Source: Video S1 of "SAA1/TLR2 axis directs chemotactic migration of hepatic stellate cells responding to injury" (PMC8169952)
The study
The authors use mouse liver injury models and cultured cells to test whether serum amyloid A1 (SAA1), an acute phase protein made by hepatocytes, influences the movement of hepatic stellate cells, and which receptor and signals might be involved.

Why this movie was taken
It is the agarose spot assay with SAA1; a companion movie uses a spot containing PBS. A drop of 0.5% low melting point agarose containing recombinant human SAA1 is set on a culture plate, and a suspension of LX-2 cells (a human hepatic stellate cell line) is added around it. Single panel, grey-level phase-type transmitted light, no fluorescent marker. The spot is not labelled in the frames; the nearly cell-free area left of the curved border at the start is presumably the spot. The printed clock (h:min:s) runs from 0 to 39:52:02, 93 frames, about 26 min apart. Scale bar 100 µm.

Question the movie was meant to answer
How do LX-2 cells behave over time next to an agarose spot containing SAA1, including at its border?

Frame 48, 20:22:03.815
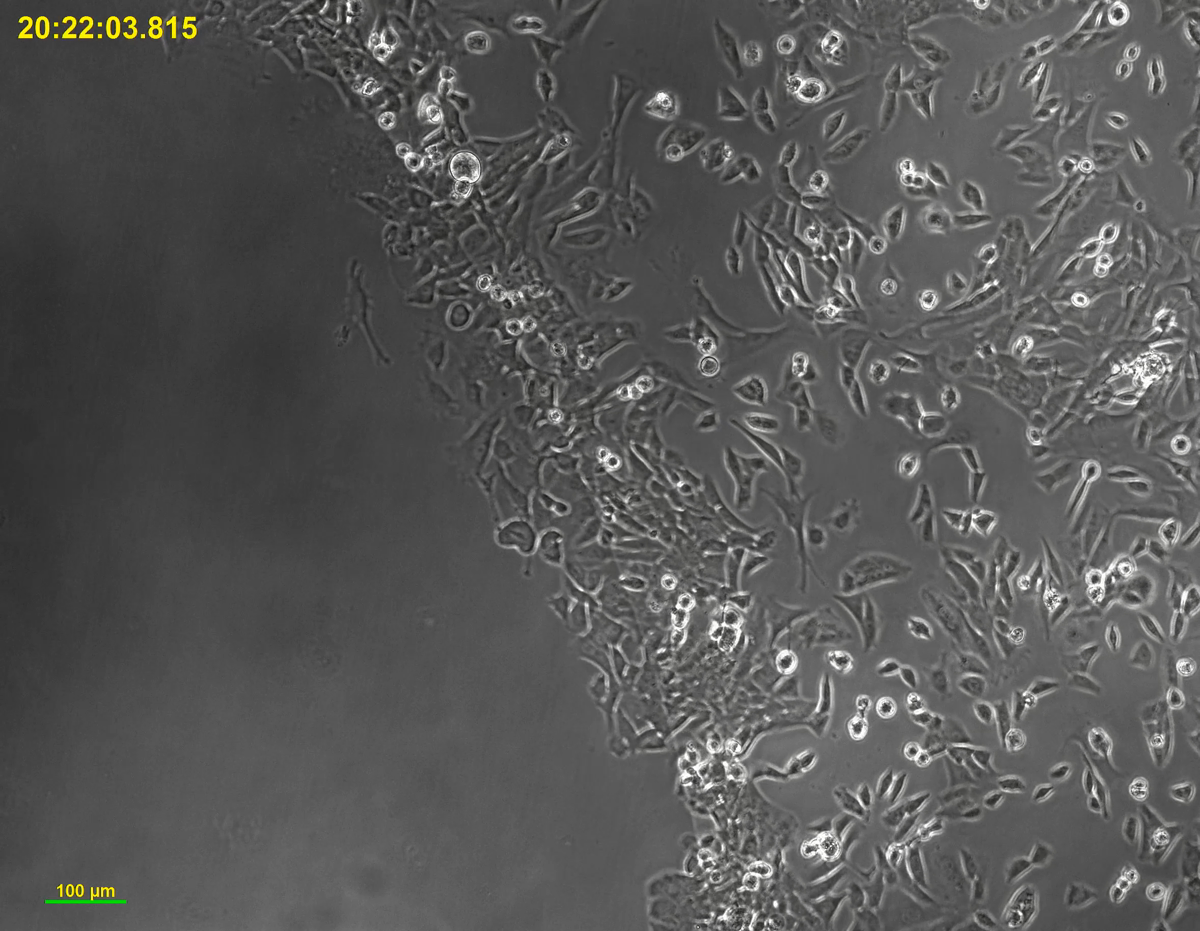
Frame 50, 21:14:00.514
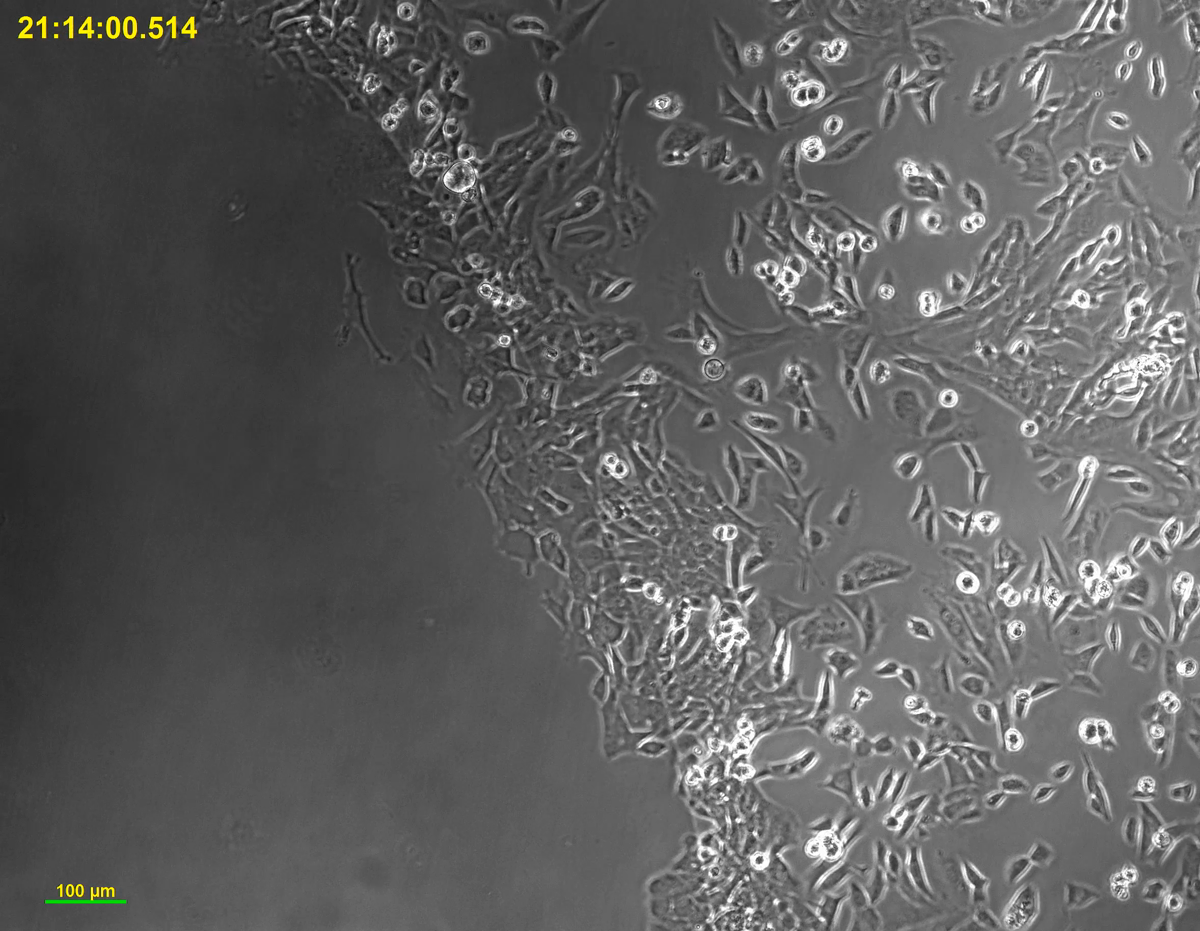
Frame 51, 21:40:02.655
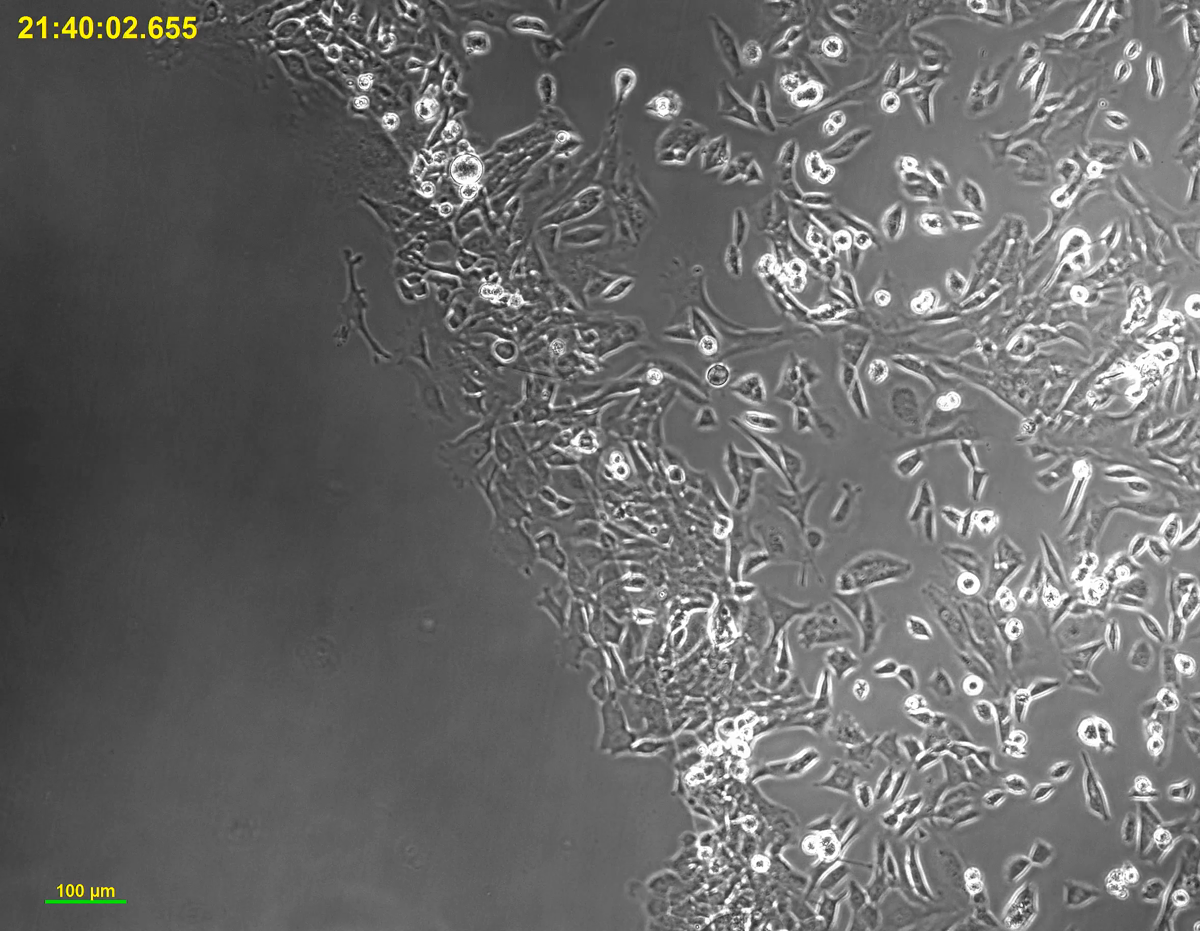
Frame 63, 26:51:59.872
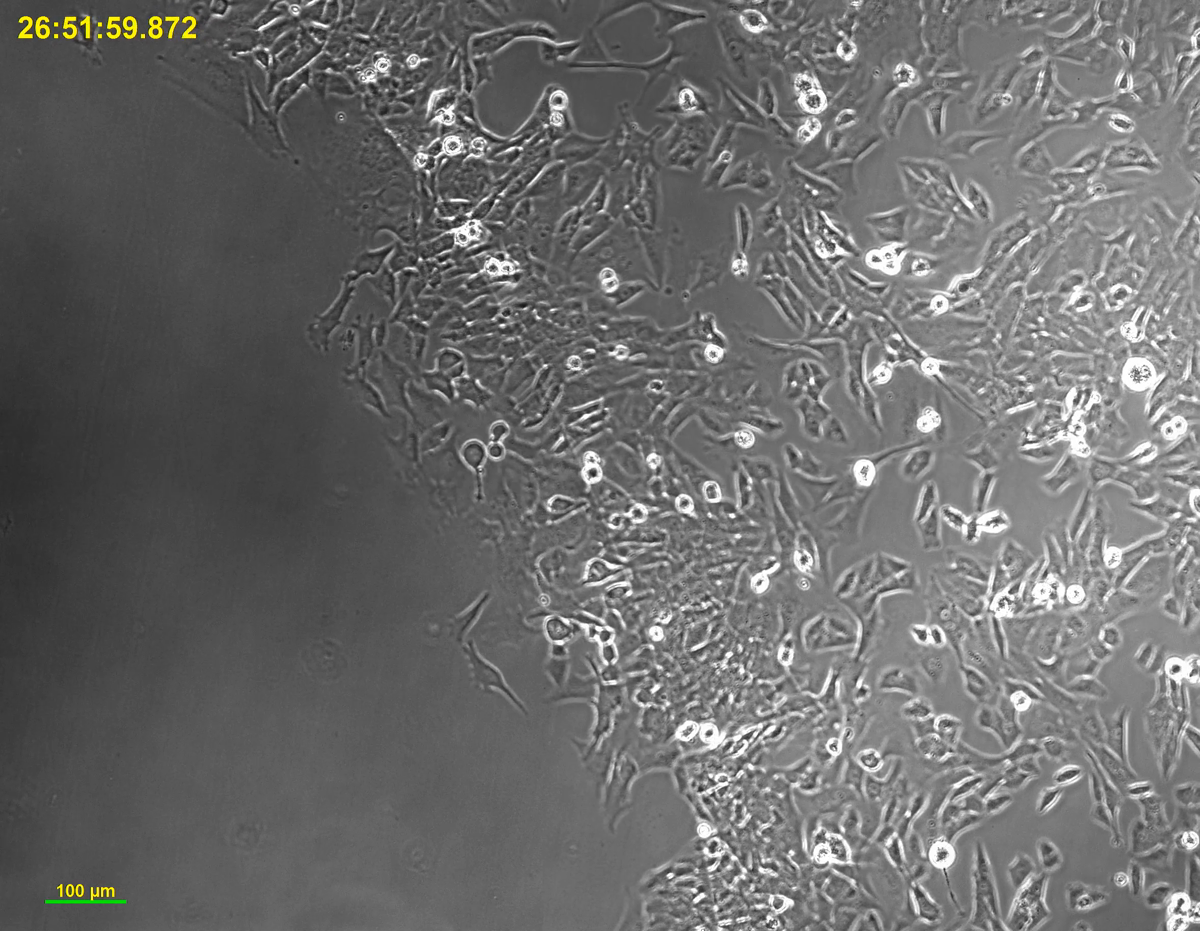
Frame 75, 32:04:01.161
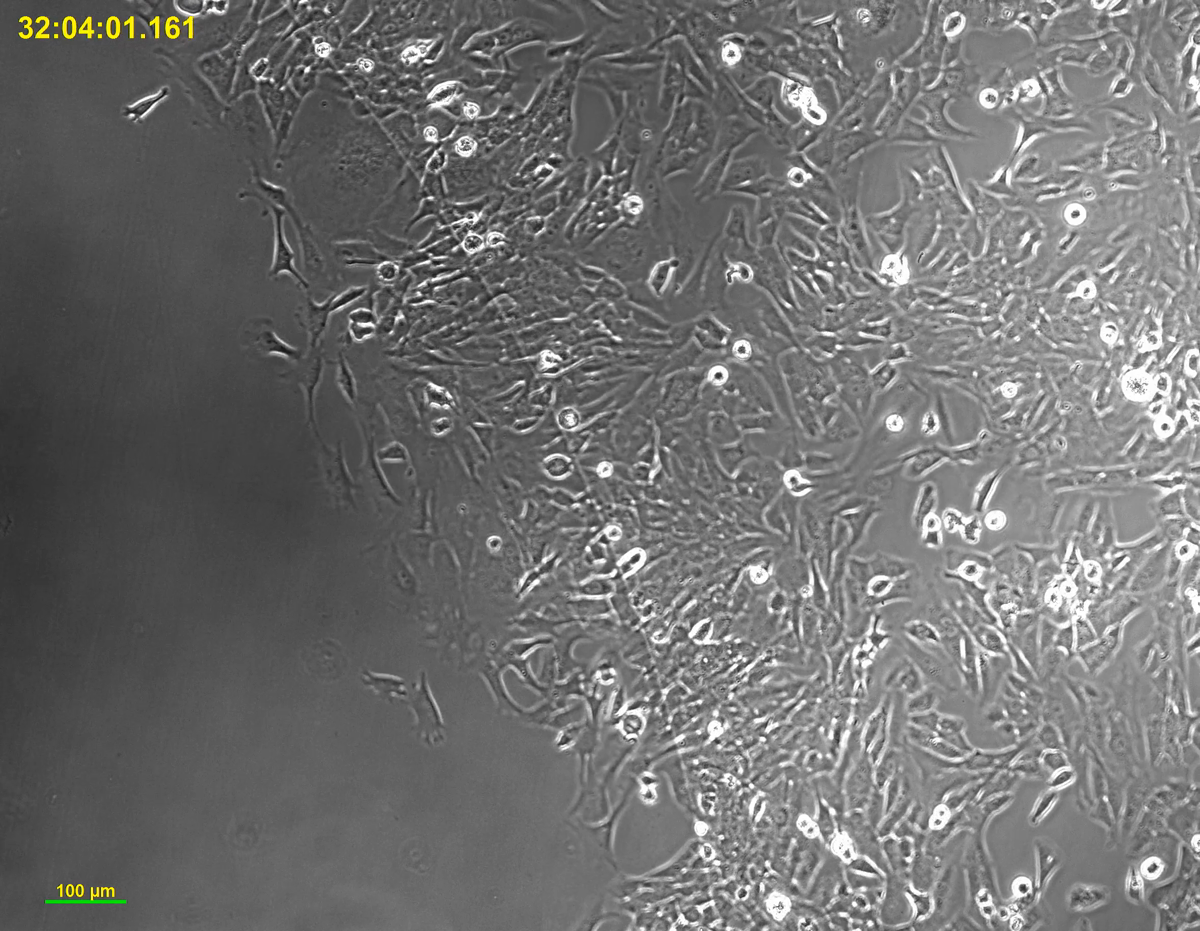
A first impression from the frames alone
Entry speeds up late, when a freely diffusing SAA1 gradient should be fading. Seen: the middle front creeps at about 5-7 µm per hour until about 22 h, then reaches about 10 and later about 15, with more separated cells. Known: a small protein in a dilute agarose drop is expected to diffuse out over hours, so the gradient should be steepest early. Inference: the late drive may be SAA1 adsorbed to plastic (haptotaxis), a slow transcriptional change such as protease or integrin induction, matrix laid down by pioneers, gel loosening, or pressure from division.

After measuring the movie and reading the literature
Cells enter SAA1 spot faster after a day
In the one SAA1 movie, liver stellate cells creep under the gel spot at about 4.5 µm per hour for a day and then at about 13 µm per hour, while in two of two companion movies they crowd at the gel edge without entering; what drives the late rise is untested.

The tests that would settle the cause cannot be run here: no labelled SAA1, no proliferation block, no second SAA1 movie. What follows is one movie and two controls.

The acceleration is real in 1 of 1 SAA1 movie. Measured from the starting border, the LX-2 sheet entered the presumed spot at about 4.5 µm/h until 24-25 h and about 13 µm/h afterwards, at 3 of 3 thresholds and in 3 of 3 thirds of the border, though not together: the bottom sped up only after 28 h and the middle stalled after 34 h. The change may be gradual, and the early phase is uneven. In 2 of 2 companion movies the border held for 40 h although cells packed densely against it.

The interpretation is partly supported. A fading gradient is reasonable, since the parent assay paper calls it transient, but SAA1 was never measured and may bind plastic or gel. I asked whether cells are better aimed late. Over all cells inside the spot they are not: the inward share is about 0.55 before 21 h and 0.52 after 22.5 h, while speed rises from about 6 to nearly 9 µm/h. In the outermost band, however, the pooled inward share rises from about 0.42 to 0.59, mostly because of a dip at 17-21 h. That speaks against a pure speed effect, so stronger aim among leaders stays open. Far-field cells speed up in 3 of 3 movies, but cells just outside the border hardly do. Cell-covered area inside the spot grows about 14-fold.

I favour, at about 40%, a plain account: SAA1 lets cells slowly under the gel, then faster and more numerous cells spread into free space. Division pressure alone is unlikely given the controls. Surface-bound SAA1, a slow SAA1 programme and a loose gel edge in this spot remain possible.

A confound: all three movies share an event at frames 50-52, 21-22 h, with a 5-8 µm shift and altered image correlation, 2-4 h before the fitted break. It may be refocusing or a medium change; the Methods do not say.

The paper reports a 12 h endpoint and, in what I read, no kinetics. Its Figure 2F SAA1 panel labelled 12 hr resembles this movie at about 35 h on the printed clock, by eye; at the printed 12 h entry is about 25-30 µm. 

Directed, faster movement at agarose spots is known. What is left as new is the speed course over 40 h. Deciding experiment: labelled SAA1, a proliferation block, cells added at 0, 12 and 24 h, undisturbed replicates.

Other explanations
1. SAA1 held on plastic or agarose (haptotaxis), or slow induction of protease, integrin or a relayed chemokine: for, entry only in the SAA1 movie, leading band more inward late when pooled, SAA raises MMP9 and MCP-1 transcription in HSCs (PMC4777566, abstract only). Against, all in-spot cells show no higher inward share late; nothing images SAA1. About 20%.
2. Gel edge loosened or poorly sealed in this one spot: for, controls keep a bright continuous rim and the SAA1 movie shows none clearly after entry. Against, other SAA1 panels in the paper also show entry. About 17%.
3. Handling or medium event at 21-22 h as trigger: for, it precedes the fitted break by 2-4 h and far-field speed is higher after it in 3 of 3 movies. Against, the front already reached 7-8 µm/h near 15 and 21 h; controls did not start entering. About 13%.
4. Crowd pressure from division alone: against, 2 of 2 controls pack densely at the border and do not enter. About 5%; as a helper once the edge is open it belongs to the favoured account.
5. Segmentation or focus artefact: three thresholds, flat controls, raw frames speak against. Under 3%.

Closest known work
Nearest opened: PMC5430824 (passages), the parent assay. Same: directed entry under a chemokine spot, transient gradient shown with 10 kDa dextran, PC-3 cells 0.30 µm/min at the spot edge against 0.13 away. Differs: counted at 16 h, low serum to stop division; no 40 h course or late acceleration in the passages read. 
PMC8169952 (source, opened): same movie, endpoint only. 
PMC10605981 (opened, passages): spots with extracellular vesicles tracked 12 or 48 h, directed movement only near the edge; no late acceleration in the passages read. 
PMC4777566, PMC4495696, PMC5994419 (abstract openings only): SAA induces MCP-1, RANTES and MMP9 in HSCs; TLR2 ligand effects on migration in synovial fibroblasts; SAA1 induces synergising chemokines in leukocytes. 
Left as new: the front-speed course over 40 h for one SAA1 spot.

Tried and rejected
Front at the lowest threshold (0.045) failed in mmc3, jumping to about 580 µm by 30 h on gel texture; discarded there. Drift, refocus and threshold as cause of the slope: rejected. Late guidance stronger in all in-spot cells: not supported; in the leading band: undecided, since pooled values rise. Division pressure alone: spoken against by 2 of 2 controls. Sharp switch: not established. Not done: single-cell tracks, mitosis duration as a clock check, cell counts.

